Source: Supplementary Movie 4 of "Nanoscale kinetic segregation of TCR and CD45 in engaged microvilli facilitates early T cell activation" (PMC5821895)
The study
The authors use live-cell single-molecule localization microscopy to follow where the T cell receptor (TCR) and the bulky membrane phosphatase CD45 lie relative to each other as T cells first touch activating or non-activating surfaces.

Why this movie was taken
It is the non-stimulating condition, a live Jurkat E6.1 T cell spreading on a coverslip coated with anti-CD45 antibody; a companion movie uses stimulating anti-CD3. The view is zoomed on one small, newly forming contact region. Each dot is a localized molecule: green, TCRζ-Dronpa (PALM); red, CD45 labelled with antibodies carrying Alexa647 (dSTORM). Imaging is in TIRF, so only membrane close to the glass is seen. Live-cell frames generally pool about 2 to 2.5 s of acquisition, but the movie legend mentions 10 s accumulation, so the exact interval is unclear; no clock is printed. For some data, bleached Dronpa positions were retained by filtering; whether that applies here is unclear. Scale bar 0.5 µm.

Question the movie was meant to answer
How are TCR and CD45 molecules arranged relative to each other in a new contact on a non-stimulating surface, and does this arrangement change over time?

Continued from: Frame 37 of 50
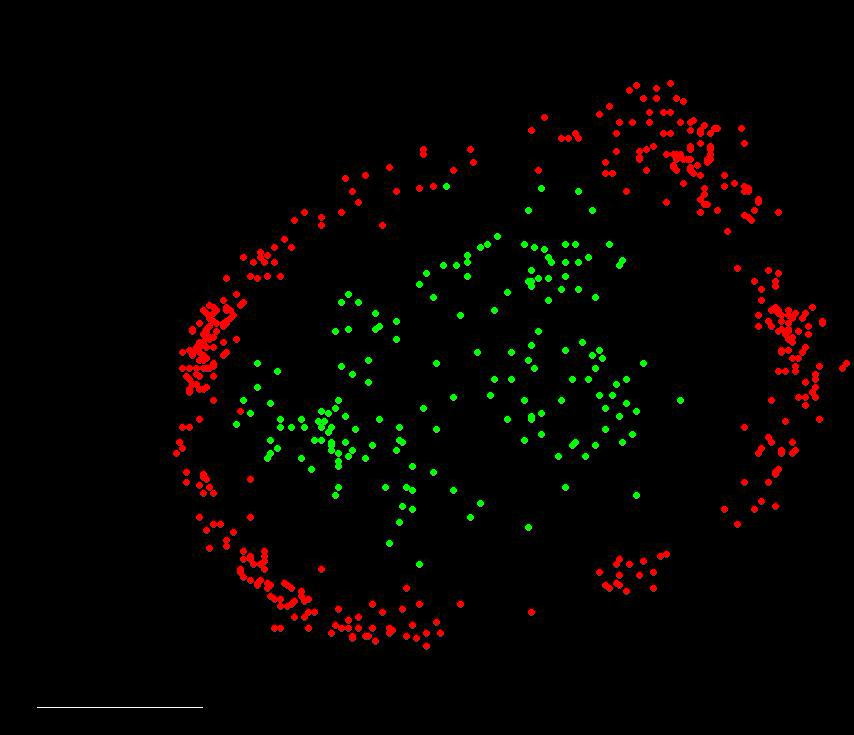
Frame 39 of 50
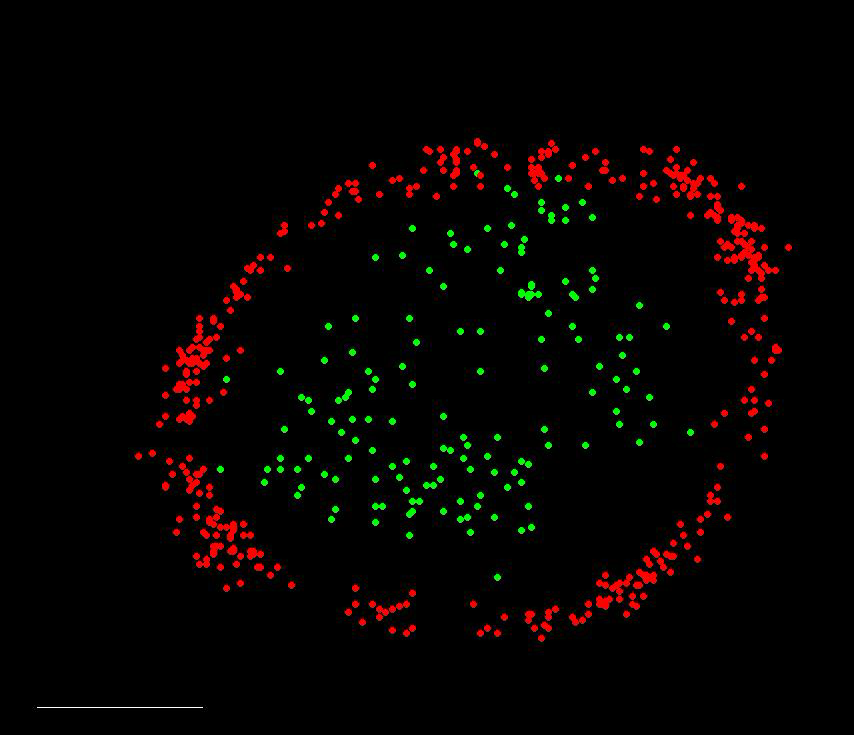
The T cell does not hold its latest advance. By frame 38 the protruding upper-right shoulder is starting to flatten, and by frame 39 it and the right flank have pulled back by roughly 0.15–0.2 µm, returning the contact to about 1.85 µm wide. CD45 stays at the border as it retreats. Membrane tension has probably overtaken local actin push, peeling the edge off the glass.

Elsewhere the rim fills in: CD45 forms a band along the lower right from frame 38 and extends across much of the bottom opening by frame 39. A new gap of about 0.5 µm at the upper left in frame 38 closes one frame later without CD45 entering the interior.

TCRζ loses its dense left group and spreads into the lower interior, which was almost empty at frame 33. Receptors can therefore occupy that region while CD45 remains excluded, consistent with selective exclusion. The receptor-poor zone narrows at mid-flank as the edge withdraws, but stays wide at the shoulder.

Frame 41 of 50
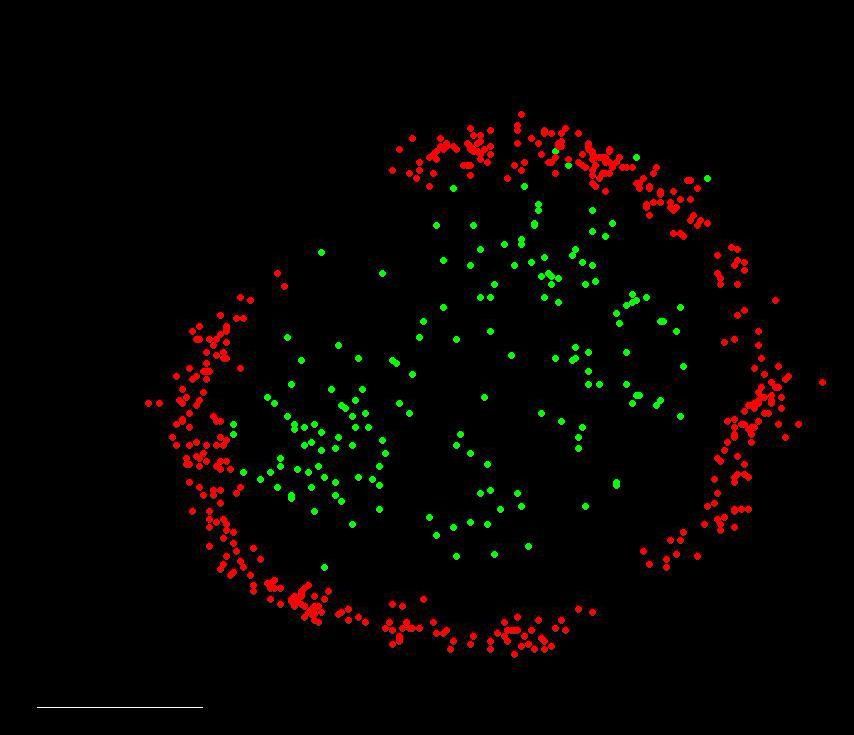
The T cell is reshaping its contact without clear net growth in width (still near 1.85 µm). The upper-right shoulder recedes by roughly 0.1 µm at frame 41 while the top edge bulges slightly outward, so local protrusion and peeling probably still offset each other.

CD45 redistributes along the rim. The dense shoulder patch thins as CD45 becomes denser at mid-right, and the bottom opening fills. A gap of about 0.5 µm opens at the upper left by frame 41, with only a few TCRζ molecules nearby and no CD45 inside, again arguing against the ring acting as a fence. Local lifting could remove the edge from TIRF range.

TCRζ spreads around a sparse centre at frame 40, then separates into a denser left group and a looser upper-right one. These shifting groups fit unliganded receptors, though Dronpa blinking may contribute. Receptors mix with CD45 along the top at frame 40, and a few reach its outer edge by frame 41. Exclusion is therefore asymmetric: TCRζ can enter the rim, while CD45 rarely enters the interior.

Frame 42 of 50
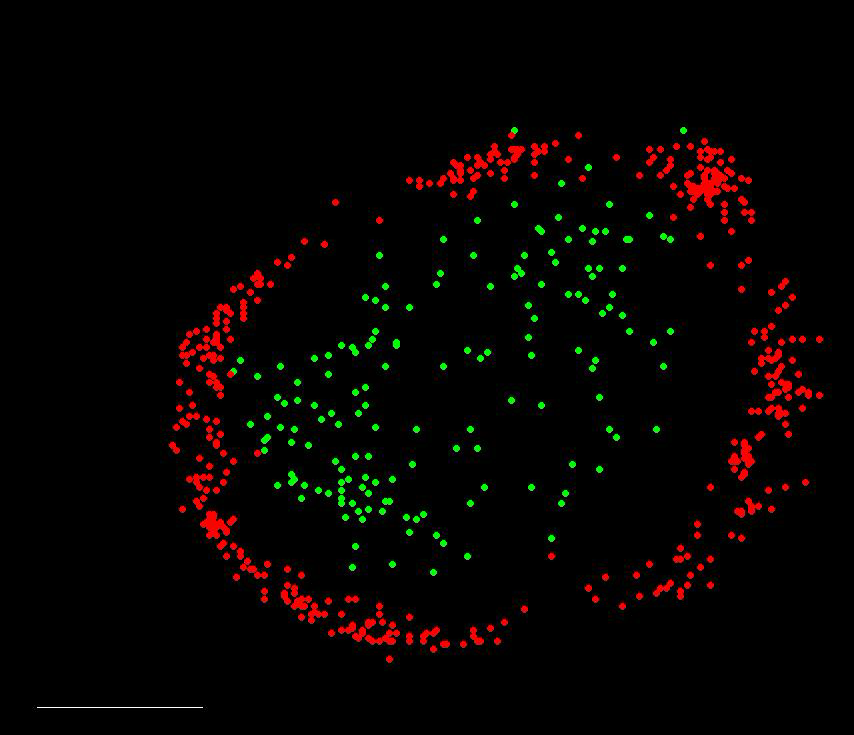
The T cell pushes its upper-right shoulder back out by roughly 0.15 µm, undoing the frame 41 retreat, and CD45 again occupies the advancing edge. CD45 that was spread along the top and shoulder now forms a dense patch at the new corner, leaving a sparse stretch of about 0.25 µm beside it. Sliding along the rim into freshly settled or folded membrane would explain both changes, although repeated Alexa647 blinking could tighten the patch's core.

TCRζ near the right flank does not follow. The nearly empty zone there widens from about 0.2 to 0.3 µm, but at the shoulder itself TCRζ stays close behind the CD45 border. A delay before receptors enter newly settled membrane is possible, yet ordinary wandering of the receptor front or sparse sampling would look the same.

At the upper left, a thin line of CD45 partly refills the gap while TCRζ also appears nearer the edge, favouring membrane resettling within TIRF range. Elsewhere TCRζ stays in two loose groups, the left one densest lower down. Only one or two CD45 molecules stray inward, so segregation survives this remodelling without TCR ligand.

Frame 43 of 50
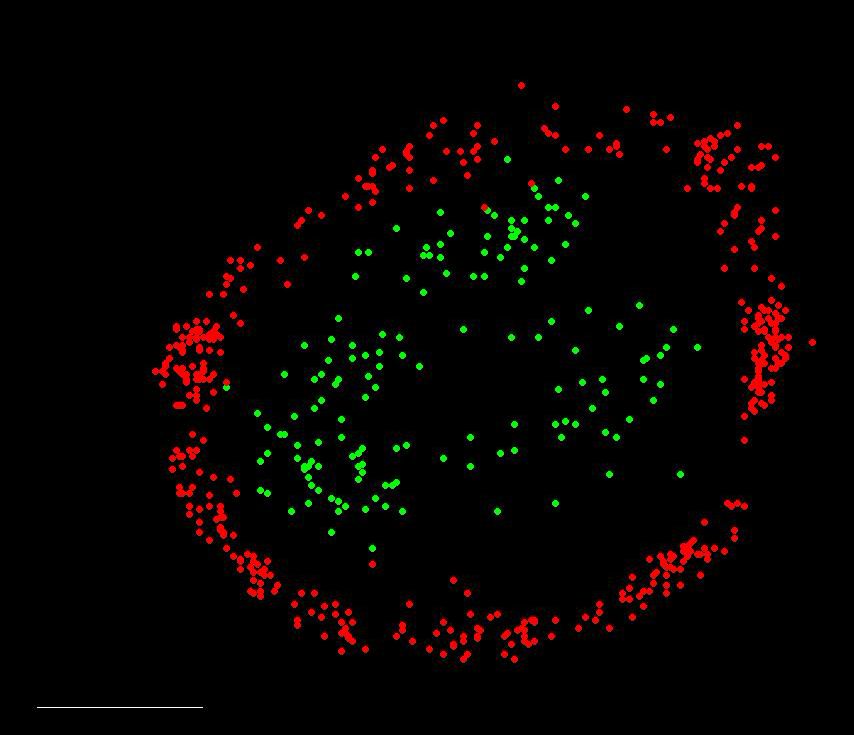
The T cell keeps its latest advance and knits its CD45 rim back together, with contact width still around 1.9 µm. The upper-right shoulder sits about 0.1 µm further out, and its tight CD45 patch has loosened, with molecules now bridging to the right flank. The top edge also bulges slightly. CD45 refills the upper-left gap as a broad, scattered band and closes the bottom opening, while a new gap of about 0.2 µm appears low on the right flank. The dispersing patch again fits mobile CD45 on settling membrane better than firm capture by the coat.

TCRζ now forms three loose groups. The right-hand one lies closer to mid-flank, narrowing the empty zone there to about 0.25 µm. Behind the shoulder, however, receptors have drawn inward as the edge advanced, leaving about 0.4 µm nearly empty of both proteins. Receptors thus move toward one part of the edge and away from another, so no simple rule of following or lagging holds; sparse sampling could exaggerate either change. CD45 and TCRζ mix only at the top, so segregation persists.

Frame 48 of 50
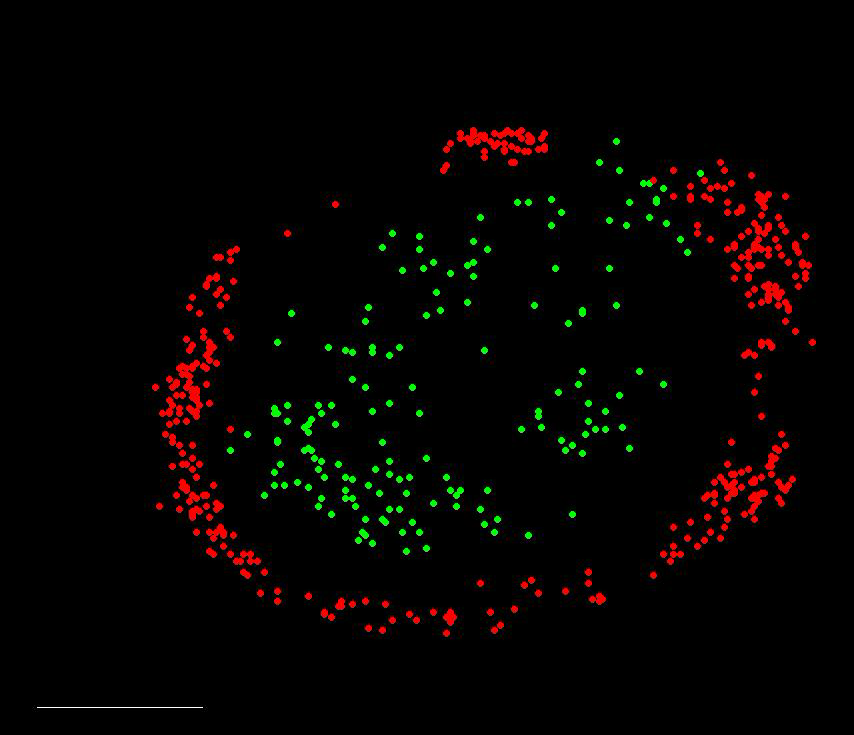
The T cell keeps CD45 at its border while the ring breaks and reforms. The upper-right shoulder first swings further out at frame 44, with scattered CD45 reaching the limit of the view and a broad, dense CD45 band along the right flank through frame 45. It then draws back by about 0.1 µm by frame 47, so width stays near 1.95 µm. The lower-right rim nearly empties of CD45 over about 1 µm at frame 46, then refills over two frames. Along the top, a broad CD45 band at frames 46–47 condenses into a compact patch, leaving gaps on both sides.

These gaps probably differ. At the upper left, open since frame 47, TCRζ is also scarce near the edge, so membrane lifting could explain it. Toward the upper-right shoulder, TCRζ reaches the border and mixes with CD45, so that membrane is within TIRF range; CD45 has probably moved along the rim, or is undersampled. CD45 still does not enter the interior.

The lower-left TCRζ group persists, tightest at frame 44 and later elongating along the lower border. It is longer-lived than blinking alone readily explains, perhaps a membrane domain, though not evidence of ligand trapping.

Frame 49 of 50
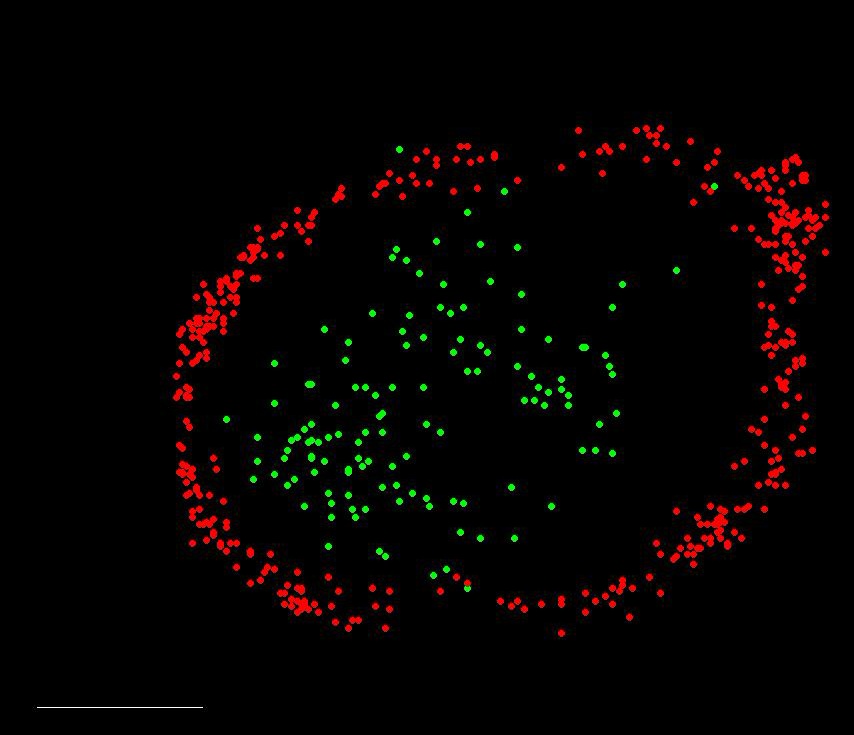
The T cell rebuilds an almost continuous CD45 ring within one frame, and receptors vacate the shoulder border as CD45 returns there. The compact top patch is replaced by a looser band, while CD45 fills both neighbouring gaps. CD45 spreading along the rim could explain part of this, but the long upper-left refill suggests additional supply from the flanks or from freshly settled membrane. TCRζ remains scarce inside that upper-left edge, so its return offers no support for my lifting explanation of that gap.

Near the upper-right shoulder, the TCRζ that reached the border has nearly gone and CD45 occupies the edge. That swap fits selective local exclusion, though about a sixth fewer TCRζ localizations appear than one frame earlier, so uneven sampling could mimic it. The right flank also fills and moves out by up to about 0.1 µm while the left recedes slightly, keeping the width near 1.95 µm. TCRζ does not follow, leaving 0.4–0.5 µm nearly empty behind the right flank. At the bottom, a few receptors reach a new CD45-sparse stretch, but CD45 still stays out of the interior.

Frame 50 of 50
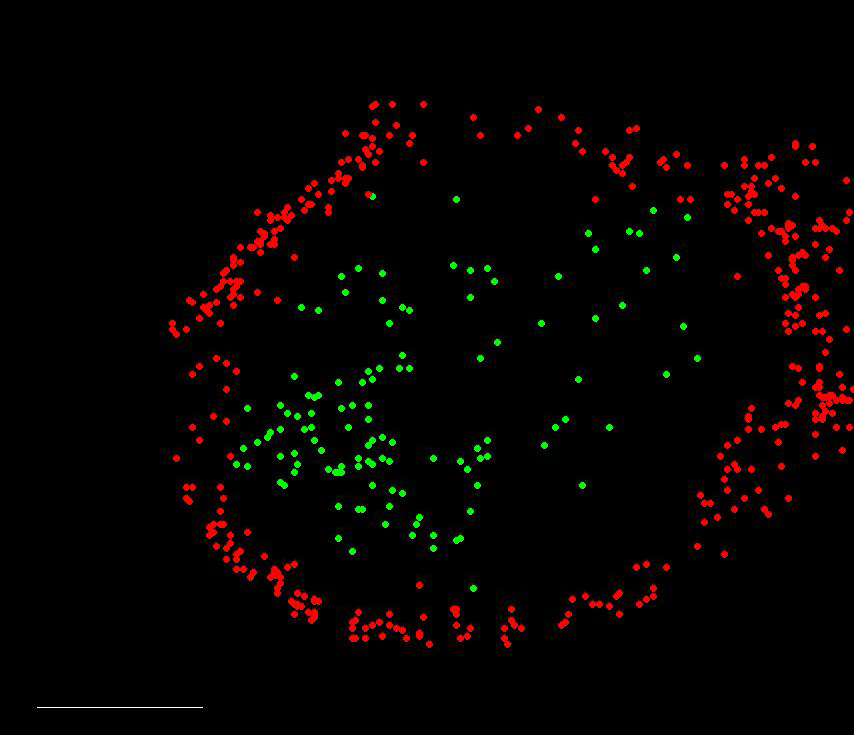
The T cell ends the movie with another outward push, and TCRζ and CD45 are still largely separate. The upper-left edge moves out by roughly 0.15 µm, and CD45 broadens across the right flank to the limit of the view, making the contact at least 2.05 µm wide; the uncropped whole-cell movie gives about 2.1 µm. Actin-driven spreading probably brings more membrane within TIRF range, although the outer CD45 could mark a fold. Not every edge joins in: the left rim becomes sparse and broken, and the lower right indents.

TCRζ's right-hand group disperses toward the shoulder, narrowing the nearly empty zone from about 0.45 to 0.3 µm, so here receptors approach an edge that is itself advancing. The lower-left group persists. TCRζ localizations are about a quarter fewer than at frame 48; the authors report fast Dronpa bleaching, so the thinning of receptors on the right may be partly optical.

Only a few CD45 molecules stray inward. A CD45-poor interior thus survives repeated remodelling without TCR ligand, consistent with exclusion tied to membrane shape or close contact. The movie cannot identify that mechanism or show whether this segregation alone starts signalling.

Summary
The T cell builds a small contact in which TCRζ occupies the interior and CD45 the border. CD45 both opposes TCR phosphorylation and keeps Lck activatable, so their arrangement can influence signalling. No clock is printed, so times are frame numbers.

At frame 1 the proteins intermix; at frame 2 a loose TCRζ patch about 0.6 µm across lies within an incomplete CD45 ring, beside a CD45-only strip. They overlap more at frame 3 but are mostly separate by frames 7–8. A zone nearly empty of both opens to about 0.1 µm by then and 0.2 µm by frame 14, and stays near that on average. The contact widens from about 0.8 to 1.4 µm by frame 8 and 1.85 µm by frame 14, as the strip's base merges into it.

Growth then slows but does not stop: area rises from about 1.65 µm² at frame 20 to 2.1 µm² by frame 48 while edges advance and retreat, probably through shifting actin push and membrane tension. CD45 patches rearrange and ring gaps open and close. At frame 50 the contact is at least 2.05 µm wide, still segregated.

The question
TCRζ and CD45 are largely segregated without TCR ligand: receptors inside, CD45 around them, usually with a nearly empty zone between (frames 14, 20, 35, 42, 50). The arrangement does change: mixed at first, it sorts and sharpens through frame 14, then is maintained with brief or local mixing (frames 40, 48).

The movie answers clearly for the later contact, less so for its start. The whole-cell movie of the same cell shows matching TCRζ in frames 1–5 but no CD45 around it, so the early overlap depends on how localizations were processed. One contact cannot show cause, generality or signalling consequence. CD45 was labelled before contact, so antibody access is a minor worry, but incomplete labelling could hide coat-bound CD45 inside; bleaching, blinking and retained Dronpa positions could also shape the pattern. On anti-CD3, the companion movie shows TCRζ in dense ribbons and clumps; here it is only slightly more clustered than random, so separation from CD45 does not require ligand, whereas strong receptor concentration appears only there.

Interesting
First, CD45 stays out where the ring opens and where TCRζ is scarce (frames 22, 33, 41), so neither a rim fence nor the receptors probably excludes it. Close apposition may, or organization inherited from a microvillus tip: CD45 is depleted from tips before contact, independently of its ectodomain but dependent on its transmembrane length [PMC8222282]. Confidence is moderate. Test: genetically tagged CD45 with a shortened ectodomain or a lengthened transmembrane segment, and variable-angle TIRF to map membrane height.

Second, the nearly empty zone sometimes widens where an edge advances (frames 37, 43), but it also widens without an advance (frames 26, 30) and narrows with one (frame 50). A membrane step is plausible; a delay before receptors enter new contact is not supported overall. Confidence is low because sampling is sparse. Test: a general membrane marker with single-particle tracking, with and without actin inhibition.

Third, a loose TCRζ group, about two to three times the mean density, sits near the same flank from about frame 16 to the end, loosening at times (frames 20, 39). It may be a membrane domain or mobile, unliganded clusters; confidence is low because Dronpa blinking or retained positions could contribute. Test: a second TCR label, blinking-corrected analysis and a ZAP-70 recruitment reporter.

